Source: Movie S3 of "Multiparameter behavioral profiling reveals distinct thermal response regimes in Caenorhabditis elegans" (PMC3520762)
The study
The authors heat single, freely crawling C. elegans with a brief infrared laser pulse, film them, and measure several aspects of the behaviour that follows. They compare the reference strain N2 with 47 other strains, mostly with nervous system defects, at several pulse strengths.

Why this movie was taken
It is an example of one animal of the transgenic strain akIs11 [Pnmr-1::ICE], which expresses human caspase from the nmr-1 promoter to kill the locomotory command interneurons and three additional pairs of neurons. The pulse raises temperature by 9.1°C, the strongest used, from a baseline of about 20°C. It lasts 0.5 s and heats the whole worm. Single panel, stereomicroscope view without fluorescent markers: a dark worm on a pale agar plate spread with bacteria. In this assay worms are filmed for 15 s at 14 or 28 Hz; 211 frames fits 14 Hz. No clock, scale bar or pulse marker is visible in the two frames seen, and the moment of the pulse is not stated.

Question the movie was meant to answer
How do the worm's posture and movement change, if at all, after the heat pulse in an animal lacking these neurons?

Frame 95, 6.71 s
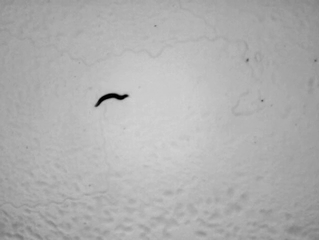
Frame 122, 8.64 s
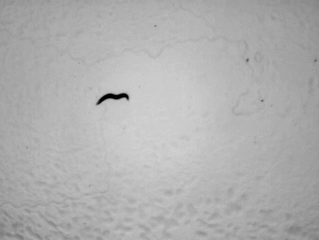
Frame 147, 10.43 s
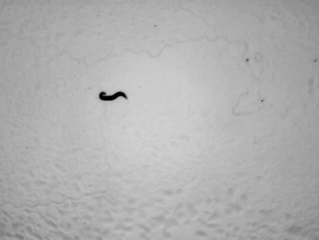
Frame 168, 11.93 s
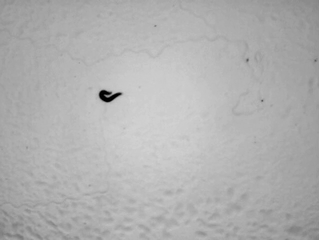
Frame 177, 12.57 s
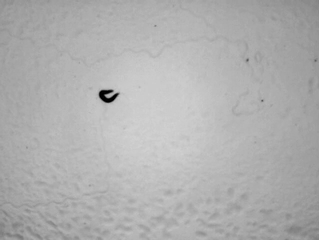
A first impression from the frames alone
The deep turn seems to form when a head-led bend and a tail-led bend of the same sign merge. Seen: at 9.00 s the head tip starts bending toward one side while the trunk already carries a bend of the same sign, which has been moving headward from the tail since about 6 s. The opposite-sign arc between them, held in the front half since about 3 s, flattens between 9.43 and 10.29 s. By 10.71-11.14 s one long bend of the head's sign runs from head to trunk and closes into the omega-like fold. My notes called this a head-led wave winning over a tail-led one. The sheets fit a merger at least as well: the two bends share a sign, so when the arc between them disappears they add up. Inference: with command input reduced, an omega-like posture could come from chance phase alignment of two independent bending sources and not from a dedicated turn command. Alternative: an ordinary head-led turn swept through a trunk that happened to be bent the same way.

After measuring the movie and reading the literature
Head and tail bends meet before worm's turn
In one heated worm lacking its main walking-command neurons, a bend starting at the head and a same-side bend creeping up from the tail join in mid-body just before the worm folds into a deep turn, but most of the bending was already in the head's own coil, so the joining probably accompanies the turn and does not cause it.

Two things could not be tested: whether deep turns in this strain depend on where the trunk is bent, which needs many animals, and which neurons are responsible. What follows is one event in one akIs11 animal, compared with two wild-type movies.

A heated wild-type worm backs up by sending bends from tail to head, then throws its head into a deep bend that sweeps tailward. This animal lacks the command neurons for backing, and the paper shows it as turning without reversing. The first reader proposed that its turn came from a head bend and a tail-led bend of the same sign merging.

The merger is there. In curvature plotted against body position and time, a shallow bend creeps headward from about 5 s, and a same-sign bend starts at the head at 8.6 s. The opposite arc between them shrinks after 9.5 s and is lost at about 37% of body length by 10.57 s. Five of five other fits agree within two frames, and a fit forced to keep the arc fails from frame 150.

The proposed meaning is not supported. Before contact the head bend is about 200-256 degrees and the trunk bend about 35. An earlier same-sign merger in the same animal, between shallow bends, made no turn, so one of two mergers led to a fold. Signs alternate along a worm, so the bend beyond the next arc always matches the head (inference).

Some measurements point the other way. The head-tail distance drops below the omega threshold three frames after the merger, and total bend rises by roughly 60 degrees across it. In the wild-type turn of S1 the tail-led bend is already 94 of an eventual 269 degrees. So a contribution from the trunk bend is not excluded; only its sufficiency is contradicted, and weakly.

Wild type differs in place and timing. In two of two N2 switches the intervening arc leaves through the head and the bends join there; no frame shows head bend, opposite arc and trunk bend together, against 24 consecutive frames here. Only one of those N2 switches becomes a completed omega turn; S2 does not meet the criterion.

Gao et al. describe opposed head and body waves after premotor ablation, and Broekmans et al. describe wild-type omegas as head pulses over a body wave. The source figures viewed (1, 2, 3, 5, 6) show speeds, states and scores, not posture.

Conclusion: observation confirmed, interpretation not supported, a new case of a known kind. Head identity rests on movement, not anatomy.

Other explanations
(a) Chance alignment of two independent bends makes the fold, with no turn command. For: the bands coexist for 24 frames and converge; the fold criterion is met 3 frames after the merger. Against: trunk share is about 12% of the final angle (35 of 300 deg); the other merger gave no turn; alternating signs make the next-but-one bend share the head's sign almost automatically (inference). Chance as such cannot be tested with n=1. About 12%.
(b) Ordinary omega turn swept through a bent trunk, nothing special to the strain. For: the N2 turn in S1 also joins a same-sign trunk bend. Against: 0 frames of head bend/opposite arc/trunk bend coexistence in either N2 switch, against 24 here; but only 2 N2 switches were seen. About 15%.
(c) Fit artefact from self-overlap. Against: the arc falls before closure, in visible trunk; the constrained fit fails. About 1%.
(d) Head and tail swapped. Width profiles do not decide, and tip activity does not either. Against: the first motion would then be a forward dash at 0.2 body length/s and the later fold and travel tail-first; this is behavioural, not anatomical. About 2%.

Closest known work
Nearest: PMC5780044 (Gao 2018; opened). Without premotor interneurons head oscillations persist but do not propagate and body bends are disorganised; with premotor interneurons and B motor neurons removed, tail-to-head waves run regardless of head-bend direction and exaggerated head oscillation stalls reversals by pulling front and rear in opposite directions. Same: head and trunk waves in opposition after command-neuron loss. Left as new: the two waves meeting in mid-body with loss of the arc between them, leading into an omega-like fold; not found in the passages read.
PMC5030097 (Broekmans 2016; opened): N2 heat-evoked omega is a head swing then a head-to-tail curvature pulse superposed on the body wave, which switches direction. Same: head pulse over an existing wave. Differs: intact animals, no mid-body meeting described.
PMC3614513 (Donnelly 2013; opened): omega begins with a steep ventral head bend and propagates back; RIM-ablated or tyramine-deficient animals fail to suppress head movements and less often make omega turns.
PMC5780042 (Fouad 2018; abstract only): several sections of the forward circuit can generate rhythms.

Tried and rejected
First montage missed the worm; redone. First N2 fit gave no output; rewritten. Tip-activity and width profiles did not settle head/tail. Rejected: merger as fit artefact; same-sign joining as unique to this strain; merging as sufficient for a deep turn (1 of 2). Withdrawn from my first draft: that both N2 movies show turns; S2 has no completed omega. Not settled: whether the merger is necessary for the fold, since closure follows it by 3 frames. Searches returned no direct match among listed results.

